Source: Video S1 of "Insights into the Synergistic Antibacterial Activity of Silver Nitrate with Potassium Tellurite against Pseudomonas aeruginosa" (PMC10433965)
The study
The authors treat P. aeruginosa with silver nitrate, potassium tellurite or both, and study how they act. They also test the same agents, with gentamicin and ciprofloxacin as comparators, on the nematode Caenorhabditis elegans.

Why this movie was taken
It is the silver-only group of the worm test; other videos show tellurite, the combination, gentamicin and a PBS control. Four to six synchronized L2 larvae were moved to agar plates containing 10 times the bacterial MIC (1.25 mM silver nitrate), with E. coli as food. Live worms, motility, body size and offspring were recorded for 5 days. The first frame is labelled "Ag Day 1" (Ag: silver nitrate). Single round microscope view; no fluorescent marker is mentioned for these videos. It probably joins clips from different days; many frames are repeats. Strain, frame interval, magnification and scale are not given.

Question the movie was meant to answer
How do the number, size, movement and reproduction of worms on silver nitrate look over the days of exposure?

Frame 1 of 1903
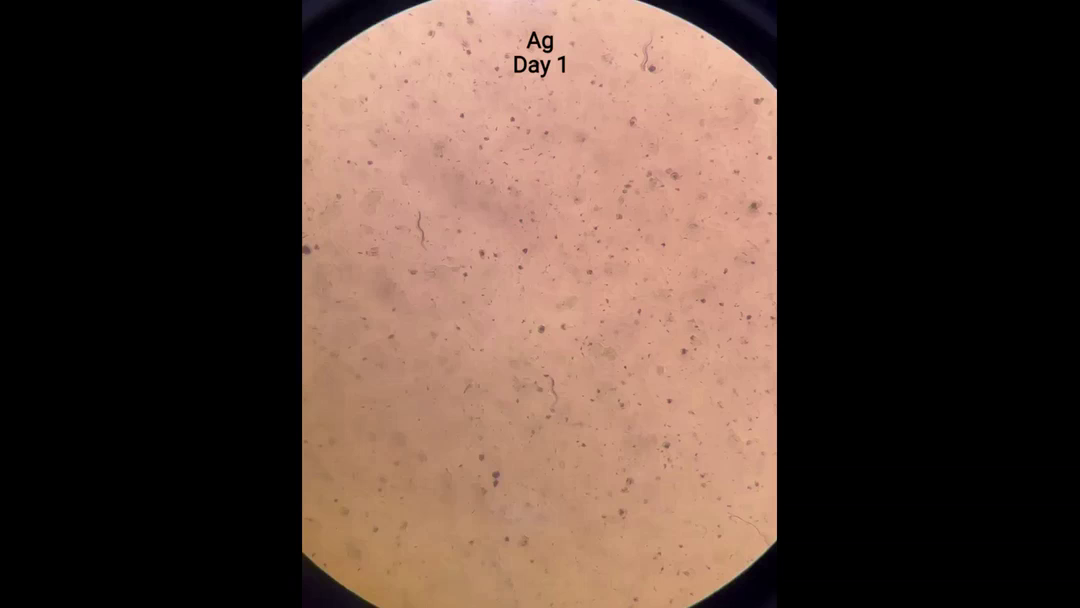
The system is a small group of *C. elegans* larvae on agar, placed there at L2 with *E. coli* as food. A larva crawls by contracting dorsal and ventral body-wall muscle alternately, which bends it into a wave that pushes against the surface, while its pharynx pumps in and grinds bacteria. In untreated worms, that food normally fuels moulting, germline growth and egg-laying within about three days at standard temperatures, so size, movement and offspring together report on general health.

Silver ions can enter through the gut with food, and perhaps across the cuticle. In other work they bind protein thiols, disturb enzymes and cause oxidative stress. Silver could also act indirectly by harming the *E. coli*, so stunting might reflect starvation as well as toxicity.

At Day 1, at least three slender, small-bodied worms lie scattered across the agar, roughly matching the few that were transferred. Their shallow S-bends fit a crawling posture, with no sign of rigid, straight bodies, but one still cannot prove they are alive or moving. No eggs or brood can be recognised, as expected so early. The abundant dark specks are probably agar debris rather than silver precipitate, because the silver-free plates of the paper's PBS control movie carry similar specks; they could still hide eggs or tiny larvae later.

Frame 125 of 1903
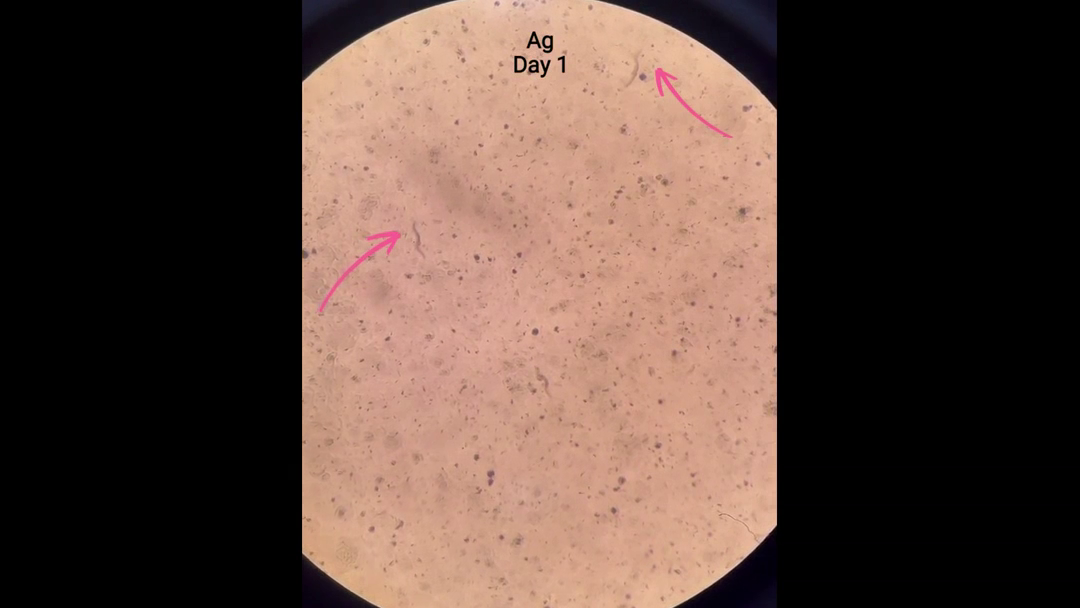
The three larvae are alive and crawling, which settles the doubt left by the first frame. Judged against fixed specks, which correct for a slight shift of the whole view, each moves by about a quarter to a third of its body length. The upper larva slides past its neighbouring dark speck and relaxes from an S into a shallow C. The larva pointed out by the authors' left-hand arrow first advances by about a quarter of its length, then reverses and ends slightly behind where it began. The unarrowed central larva meanwhile travels the other way, so none of this is stage drift.

Changing bends, and one change of direction, mean that the motor circuit and body-wall muscle still work on silver at Day 1. Brief reversals are also part of healthy foraging. The displacement is small, but without a frame interval or a control here, slow crawling cannot be called toxicity; larvae also slow down or dwell on food.

Body size does not visibly change, and no offspring can be recognised. The thin line at the lower edge keeps its shape, so it is probably a fibre or track.

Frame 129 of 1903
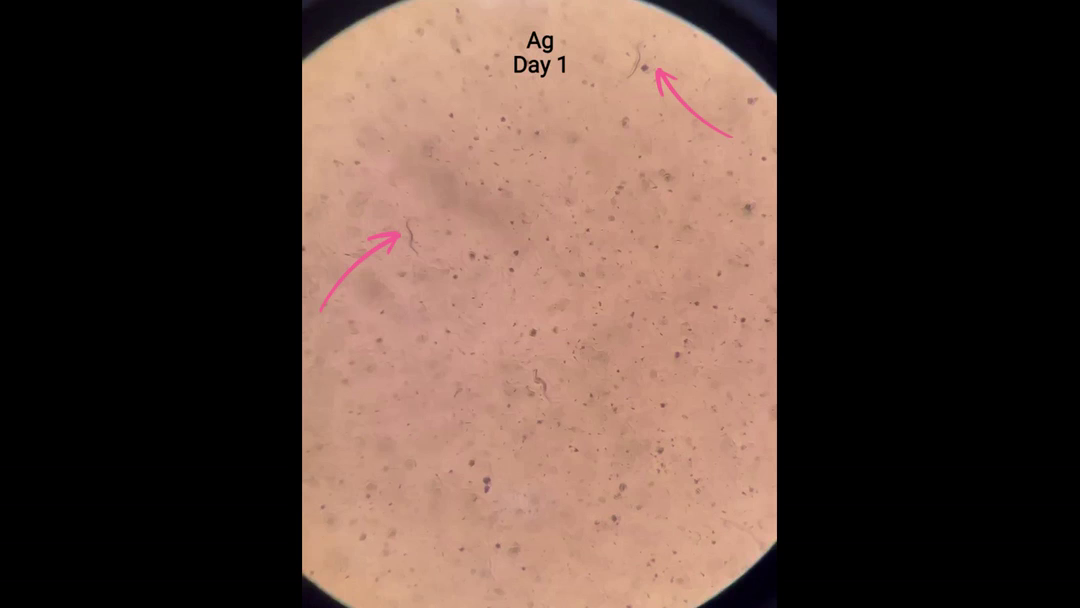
The larvae do not visibly crawl over these few frames. The view refocuses and enlarges slightly, and once that is allowed for, each larva keeps its place beside the nearest specks, with the upper one still next to its dark speck. Their bends are also largely kept. The central larva's sharper hook is probably just better focus, and its body has not grown. This interval is too short to tell a pause from slow crawling, so it says nothing about silver's effect on motor nerves or muscle.

The refocusing does help with depth: the larvae stay distinct while many specks and the thin line at the lower edge fade. Those features therefore probably lie at other depths, within or under the agar, which fits debris better than eggs laid on the surface.

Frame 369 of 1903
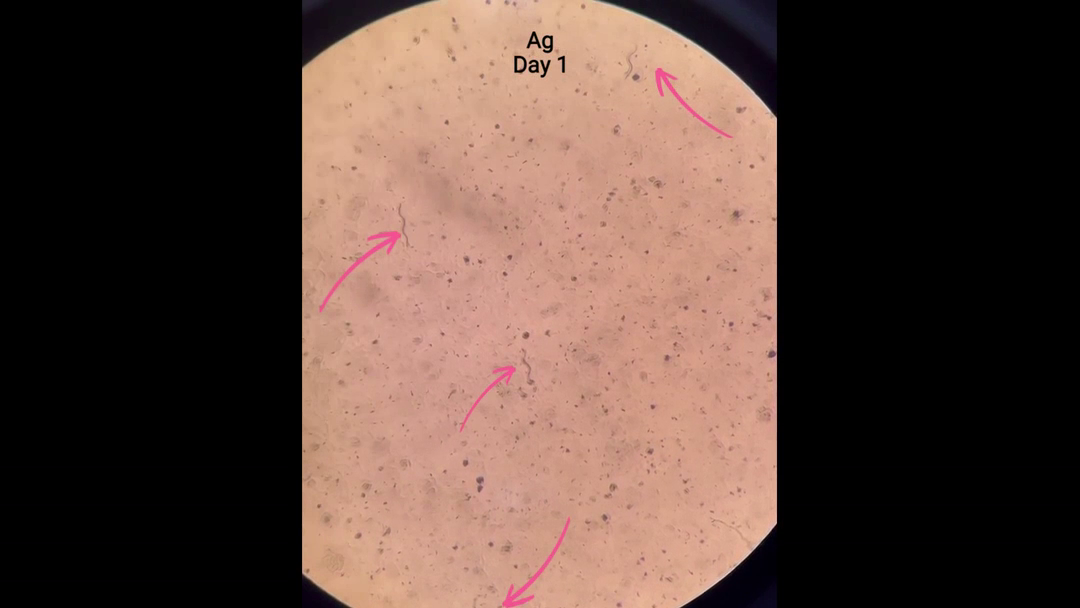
All three larvae are crawling, so the near-stillness of the previous short interval does not show that they had stopped. Measured against fixed specks, the central larva moves steadily by nearly half its body length, closing on the dark speck ahead as its hook opens into a looser wave. The larva at the left-hand arrow ends its reversal and then moves forward again by about half its length. The upper larva crawls about a third of its length past its neighbouring speck, then reverses midway and comes back, ending close to where it began. Different directions and re-formed bends point to alternating muscle contraction rather than drift. On Day 1, silver has therefore neither paralysed them nor stopped them switching between forward and backward crawling, though subtler slowing cannot be judged.

The authors now also mark a probable fourth larva, faint and partly cut off at the lower edge, which would fit the four to six transferred. Growth and offspring remain undetectable.

One correction: the specks and lower-edge line now sharpen together with the larvae, so my depth argument against surface eggs was weak; the line's fixed shape still suggests a track or fibre.

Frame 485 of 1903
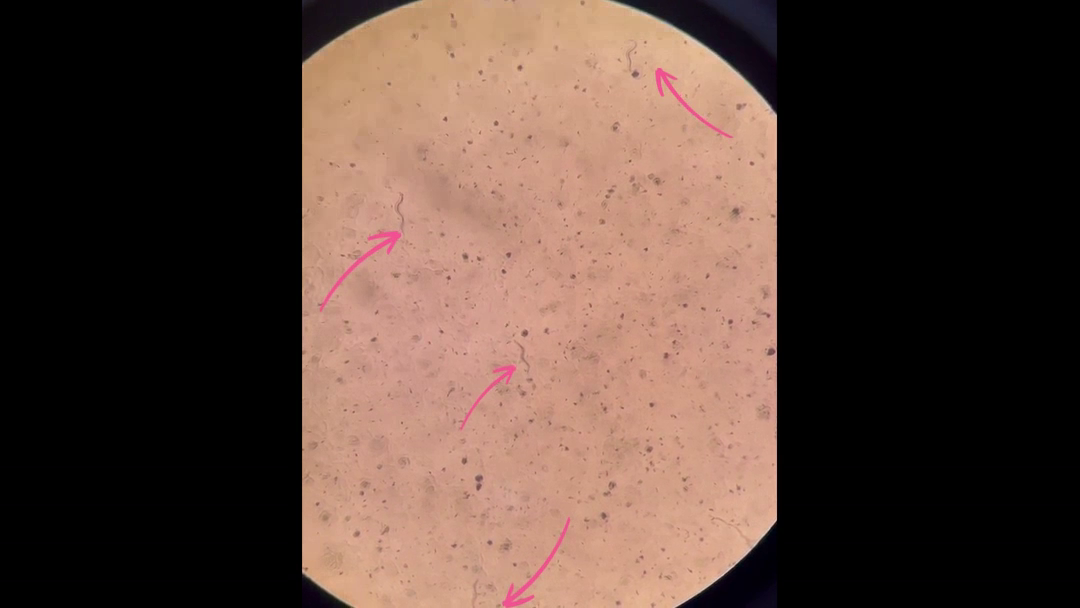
All four larvae are now crawling, and the probable fourth one, cut off at the lower edge before, proves to be a live worm: it advances into view and shows more of a slender, curved body. This fits the low end of the four to six transferred. Relative to fixed specks, the other three each move by roughly a fifth to a third of a body length. The left-arrow larva deepens its wave as it goes, the central one glides up beside the dark speck it was approaching, and the upper one keeps going in its new direction. Movement is gradual, and re-formed bends point to muscle-driven crawling on silver rather than passive drift.

The larvae head roughly the same way, perhaps by chance or toward food; the frames cannot say which.

The day label has gone, but the same specks remain, so this is still the Day 1 field. Nothing here yet tests growth or reproduction, and no offspring can be recognised.

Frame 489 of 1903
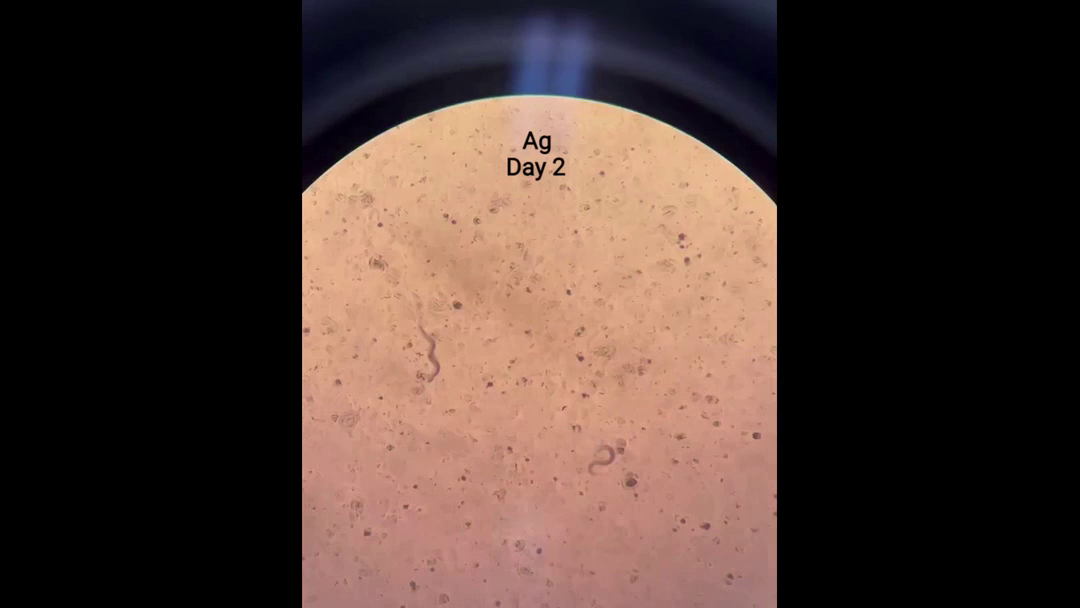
The worms have apparently grown during the unseen day between clips, so silver has not completely blocked feeding and growth. The Day 2 label and changed speck pattern mark a new field, where two worms look thicker, darker and roughly one and a half times as long as the Day 1 larvae. The field edge curves similarly and the specks look comparable in size, suggesting similar magnification, though a changed objective cannot be excluded. Such growth would mean that the pharynx and intestine still take in *E. coli* and supply nutrients for tissue growth and probably moulting. Without the control here, partial stunting remains possible.

One worm holds a crawling wave; the other is strongly hooked, perhaps in a turn. Neither posture yet proves movement on Day 2. Finding two worms instead of four does not show deaths, because the others may lie outside this view. No offspring can be recognised, as expected about a day after L2.

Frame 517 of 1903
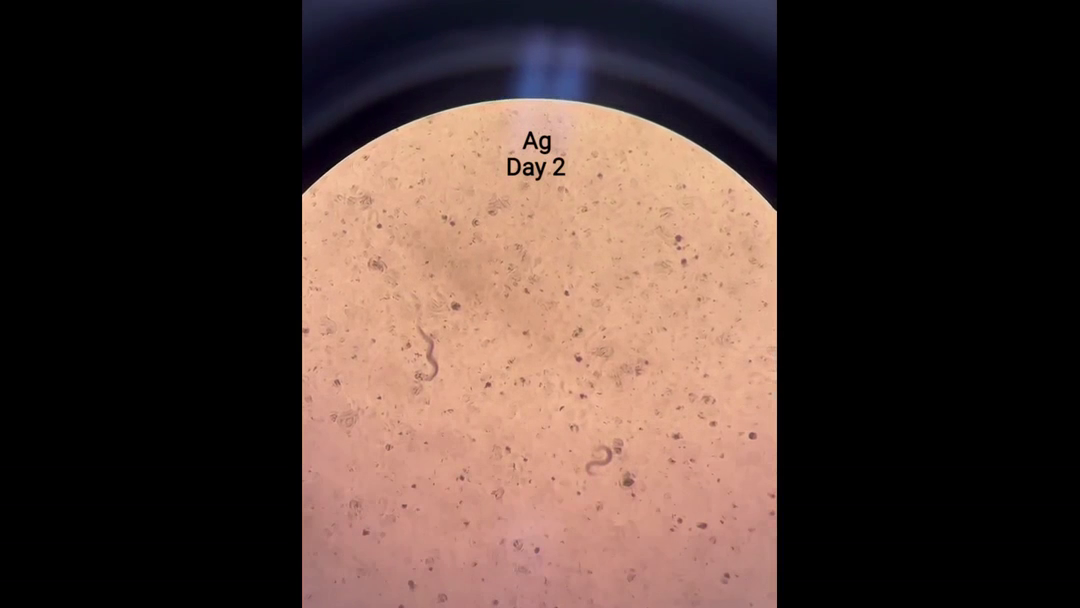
Neither Day 2 worm visibly crawls over this short interval. Once the slight shift of the whole view is allowed for, the wave-shaped worm stays beside the same specks, and the hooked worm keeps its bend next to the dark particle it almost touches. A faint tightening of the hooked worm's lower end is too small to count as movement.

This does not show that silver has paralysed them. At the Day 1 pace, roughly a quarter of a body length over about four times as many frames, so short a stretch would give only a barely detectable advance. The worms could also be pausing on food, or, less likely, be dead. Their curves do not decide the matter: active muscle tone can hold a bend, but the thin water film on agar can also keep an inactive worm in its last posture. A longer stretch should show whether the bends re-form. Body size is unchanged, and no offspring can be recognised.

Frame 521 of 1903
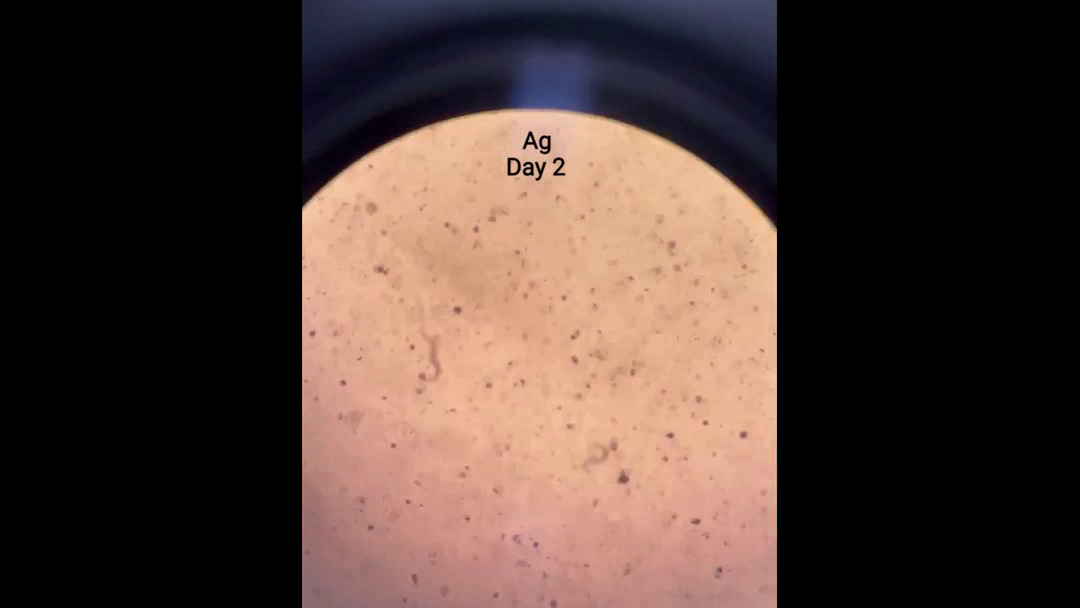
Neither worm visibly crawls over these four frames, so its muscle activity on silver at Day 2 remains untested. The microscope is refocusing and the whole view contracts slightly. Once that is allowed for, the wave-shaped worm keeps its place among the neighbouring specks, and the hooked worm still curls beside the same dark particle. Both turn pale and blurred, which is loss of focus rather than a change in their tissues, and any small flexing would now be hidden.

Many specks stay distinct while the worms blur, so some probably lie at another depth, perhaps within the agar, as debris or precipitate would. Others, such as the small cluster near the field edge, soften along with the worms and may share their surface, so eggs cannot be ruled out by depth alone.

One correction: the darker, thicker look I used as a sign of growth depends partly on focus, so greater length is the better evidence.

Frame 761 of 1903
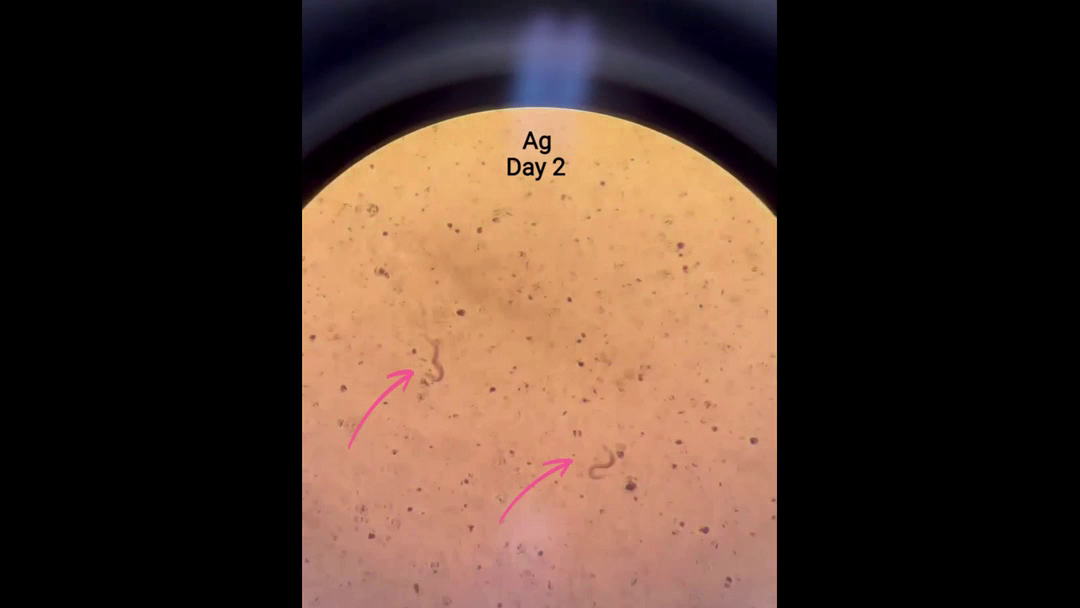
The hooked worm is alive on silver at Day 2. Its bends re-form: the arch beside the dark particle loosens, and a new curve opens the opposite way along the body, mostly in the middle of this interval. The shape stays distinct in sharp focus, so refocusing cannot explain it. Motor neurons and body-wall muscle therefore still bend the body, but the worm stays beside the particle, so the bending does not become forward travel.

The wave-shaped worm also keeps its place among the specks and most of its wave; the curl at its lower end tightens a little, which may be a small bend but is too slight to prove activity. On Day 1, larvae covered up to about half a body length over 240 frames, so both worms now travel less. Silver could be weakening locomotion, but dwelling on food or the quiet period before a moult fits too, and clip playback speeds may differ. Worms on PBS in the paper's control movie also crawl little on Day 2.

Neither worm visibly grows, and no offspring can be recognised.

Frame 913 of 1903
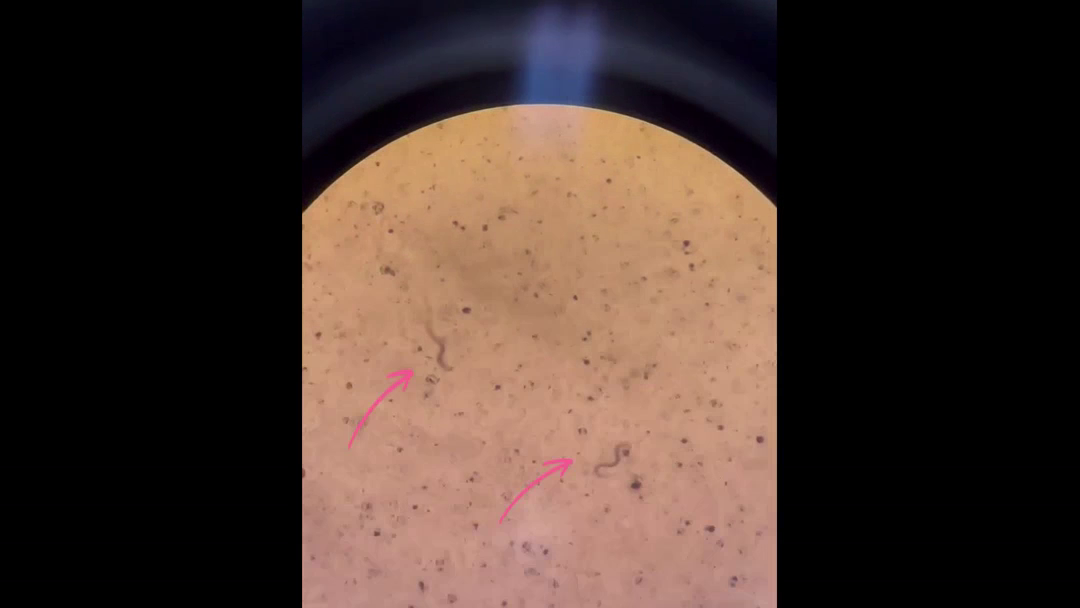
Both Day 2 worms are now clearly active, so silver has not paralysed either one. After a period with little change, the wave-shaped worm uncurls its lower end and draws it away from the ringed speck it had been touching. The body shifts toward its upper end by about a sixth of its length, beyond the slight shift of the whole view. This directed slide probably reflects a resumed crawling wave.

The hooked worm keeps its lower end in place while its upper part re-bends into a fuller S and arches over the dark particle. This could be local probing or foraging, but the head cannot be identified.

The wave-shaped worm's recent pace approaches the slower Day 1 larvae, so its earlier stillness looks more like a pause than lasting weakness, weakening my suggestion that silver had impaired locomotion.

The day label disappears, but the specks still mark the Day 2 field. No growth or offspring can be recognised.

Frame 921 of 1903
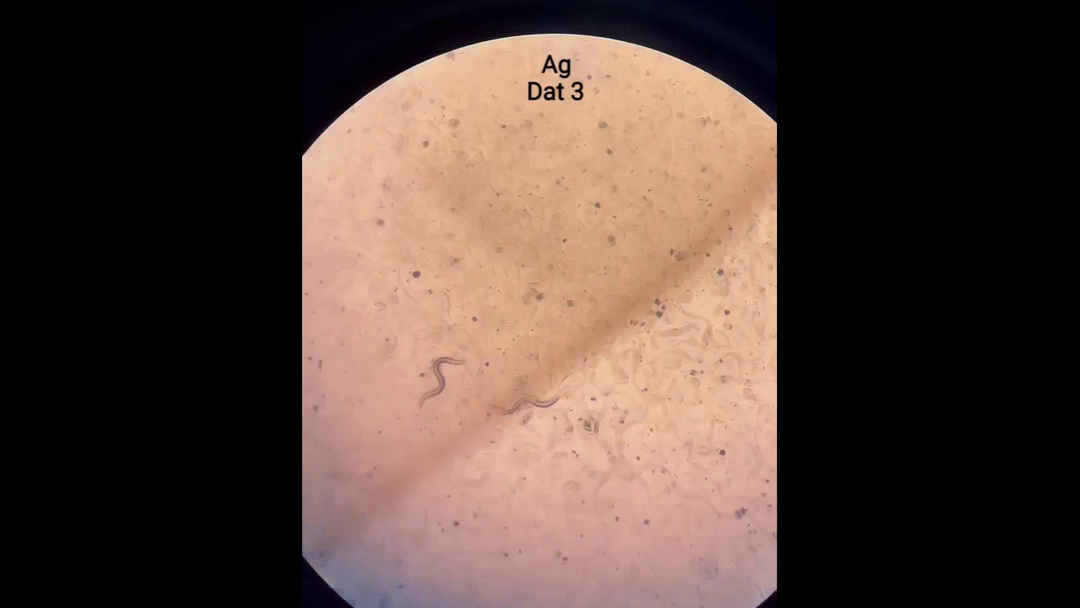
The worms have apparently kept crawling and growing on silver during the unseen day. The clip labelled "Dat 3" (evidently Day 3) shows a new field, where many faint, sinuous marks crisscross the surface. These are probably tracks pressed into the agar or bacterial lawn by repeated passes, implying sustained muscle work and foraging. Some could be small larvae, but none can be distinguished from a track yet.

Two worms are in view, perhaps not those filmed earlier. They look stouter and crisper, and in a similarly sized field they are roughly a quarter to a half longer than the Day 2 worms, nearly keeping up the proportional growth seen from Day 1 to Day 2. Feeding and moulting have therefore probably continued on silver, although sampling, a possible change of magnification and the missing control mean that slower than normal growth is not excluded. No eggs can be recognised.

Both hold crawling waves without visible movement over these few frames, too short a time to judge. The blurred diagonal band may be a lawn margin, or a mark or shadow beneath the agar.

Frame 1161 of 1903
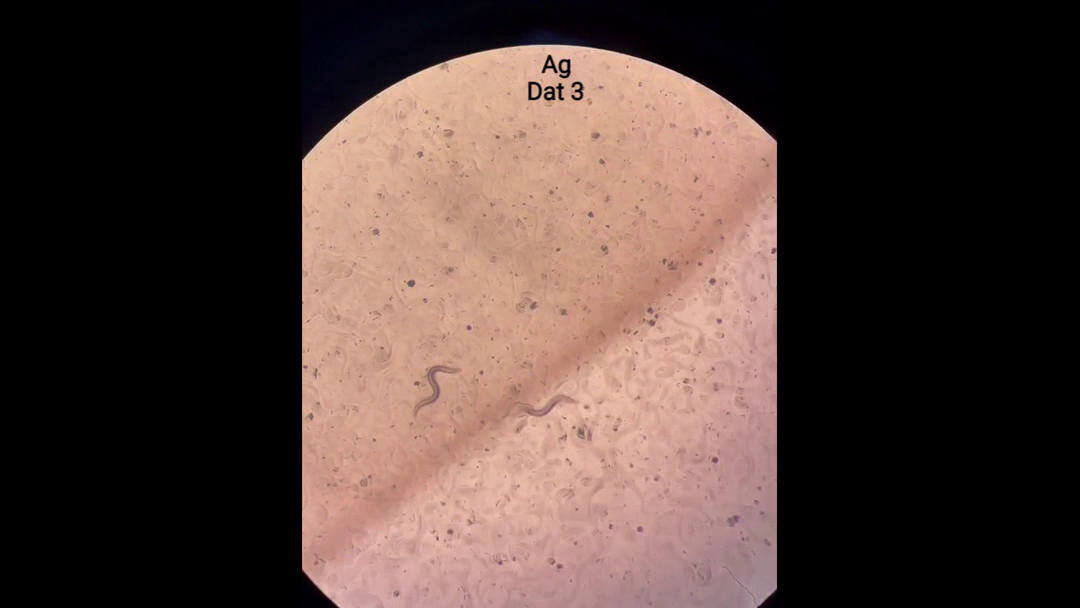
At Day 3 on silver, at least one worm can still drive a crawling wave. The worm beside the diagonal band advances by about a third of its body length toward the dark particle cluster, measured against nearby specks. Most of this comes in the middle of the interval. Its crest and trough exchange places as the body slides forward, so motor neurons and body-wall muscle are still alternating their activity. It covers about as much ground as the Day 1 larvae did, though fewer of its own, longer body lengths, so there is no clear progressive paralysis; playback speeds may also differ.

The other worm keeps its S-shape beside the same specks; it could be pausing, dwelling on food or impaired.

Sharper focus reveals sinuous marks on both sides of the band, none visibly moving, which favours old tracks over larvae. It also weakens my suggestion that the band is a lawn margin; a mark beneath the agar now seems likelier. Neither worm visibly grows, and no eggs can be recognised.

